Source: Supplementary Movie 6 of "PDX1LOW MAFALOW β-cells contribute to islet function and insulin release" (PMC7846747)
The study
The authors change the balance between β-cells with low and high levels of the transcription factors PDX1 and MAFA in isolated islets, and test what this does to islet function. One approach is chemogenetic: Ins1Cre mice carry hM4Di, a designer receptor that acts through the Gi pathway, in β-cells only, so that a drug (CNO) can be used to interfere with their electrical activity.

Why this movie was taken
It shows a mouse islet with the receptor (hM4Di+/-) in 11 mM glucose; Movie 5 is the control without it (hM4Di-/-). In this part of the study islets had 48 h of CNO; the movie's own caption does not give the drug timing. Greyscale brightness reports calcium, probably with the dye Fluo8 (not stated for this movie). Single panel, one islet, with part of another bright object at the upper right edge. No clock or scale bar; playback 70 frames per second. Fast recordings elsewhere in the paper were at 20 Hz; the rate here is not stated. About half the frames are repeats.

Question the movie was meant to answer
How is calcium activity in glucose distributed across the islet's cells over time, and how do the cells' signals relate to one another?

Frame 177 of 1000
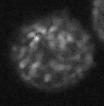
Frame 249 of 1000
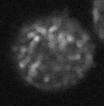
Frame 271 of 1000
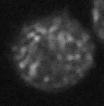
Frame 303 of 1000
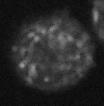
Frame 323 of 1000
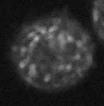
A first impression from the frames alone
A small inner patch pulses at or just before the onset of several neighbouring groups. Seen: a patch in this area lights near frame 369 just before the upper arc rises near 373. It is lit again by 969 in the same place, before the upper-left cells and arc rise near 977, and it fades by 986 while they stay up. The strand's inner end, which overlaps or adjoins this patch, pulses near 171 as the lower band rises, near 689 as the band's inner end rises, and near 825 before several groups rise at 831 to 837. The notes describe these as separate events. Inference: the site may be an early-firing or relay cell that tips partly recovered neighbours over threshold and then drops out. It is not a general leader: in the 451 to 459 local wave it fires last, and in the late phase the group above the centre rises before it is noted.

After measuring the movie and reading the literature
Brief inner flashes accompany neighbours without reliably leading
In one mouse islet whose cells fire out of step, a small inner spot flashes briefly nine times, often close to the moment some neighbours switch on, but it fires strictly first in only three of the nine flashes, no more than chance would give, and nothing shows that it triggers them.

What counts against the idea comes first. If the inner patch set off its neighbours, it should fire before them. It is strictly first in three of nine pulses, and time shifts of the same pulses give 1.8 (p 0.23). The decisive test, stimulating or silencing it, cannot be done on a movie.

The patch itself is real. In a stable image a fixed region left of centre gives nine pulses well above noise. Most last 8-20 frames, while several neighbours stay up for tens of frames. So it does drop out early, as the reader said. It may be two touching cells: the pulse near 689 peaks about five pixels above that near 369, and two rises blend into the strand below.

Its order is mixed. It is ahead near 363, 683 and 822, and near 967 ahead of the arc but behind the core. It is level near 166 and 659, behind near 147 and 451, and nearly unaccompanied near 470. Many group onsets occur without it.

Two tests favour a lead. Eight of nine pulses are followed by an onset in one of five hand-picked groups, 4.2 expected. Of 44 cases in which a hand-picked neighbour was silent, 15 rose soon after, about three times chance. But those neighbours were picked after seeing the movie. With neighbours chosen by distance, the first excess is not significant and only coincidence within four frames stands. The second falls to p 0.059-0.076, and the patch ranks sixth or seventh of seventeen sites, behind the strand and the core. A rise-rate score ranks the patch first of sixteen but fails when the foot of the rise is used or pulse 822 is removed.

The modest reading is therefore best: a briefly firing site shares in local, partial waves whose starting point moves. That is seen in timing only; coupling, cell identity and cause are untested.

In Movies 5 and 1 islets fire almost as one, so the test does not apply there. The paper reports lower connectivity, fewer hubs and lower Gjd2 in these islets and calls the activity stochastic; I found no firing order in it. Moving wave origins are known; the nearest account is of changeable excitable regions that start waves. Published initiators are more active than average, while this site is active 14% of the time. With one islet and nine pulses, that contrast is only a lead.

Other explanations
1. Local initiator or relay that tips partly recovered neighbours (about 0.2). For: first at 363, 683, 822; the silent-neighbour test with hand-picked neighbours, 15 of 44 against 12% expected, which survives dropping any one pulse (p at most 0.037). Against: strictly first 3 of 9, p 0.23; neutral neighbours p 0.059-0.076; core passes the same hand-picked test (10 of 22) and strand is top with nearest neighbours (8 of 21, 10 of 29); 470 has no followers. No evident recovery-time rule: neighbours 41-442 frames after their last onset rise, while others 40-449 frames after do not. The causal test, stimulating or silencing the site, cannot be run here.

2. Chance overlap in a busy islet, helped by choosing groups after viewing (about 0.1). For: the after-pulse excess depends on group choice. Against: coincidence within 4 frames remains.

3. Spill or out-of-focus light from arm and strand (about 0.05). For: 147-171 and 451 rises merge with them. Against: at 822 the patch rises alone with its own footprint, and it decays while neighbours stay up.

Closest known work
Nearest: PMC5743929 (opened by passages). Recording and model: changeable confined regions of raised excitability start calcium waves, with smaller clusters active in some phases. Same: moving local origin. Different: no reduced-connectivity genotype and no named brief site.

PMC10027448 (opened by passages): wave initiators in slices change more than hubs and have above-average active time. Same: first in some waves only. Different: here active time is among the lowest, and that study kept only waves with more than 45% of cells.

PMC11820133 (opened by passages): leaders are peripheral and change as the wave axis rotates; whole-islet waves.

PMC6624746 (opened by passages): changeable confined origins, no fixed pattern in the plateau phase.

PMC9506623 (opened by passages): first responders, defined at the first rise after glucose, which this movie does not show.

PMC13124488: abstract seen in search only.

Left as new: only that one low-duty, brief-firing site is sometimes ahead in partial waves (4 of 9 pulses, one of them in part), in one hM4Di islet.

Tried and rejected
Drift: at most 0.15 px. Repeats: no two kept neighbouring frames are identical. Spill as the whole cause: rejected by the lone 822 rise. Single-cell claim: not secured. Five-group test (p 0.0065) and silent-neighbour test with hand-picked neighbours (0 of 460 shifts): set aside because neighbours were chosen after viewing; neutral choice gives p 0.12-0.19 and 0.059-0.076. Strictly-first count: 3 of 9, p 0.23; the arm has 2 of 8 and the band 2 of 7. Rise-rate score: not robust. Dropping pulses from the nearest-8 silent-neighbour test moves p between 0.015 and 0.165. The strict onset detector missed the fast right-hand band site and was relaxed later, after which it gave 24 onsets there.

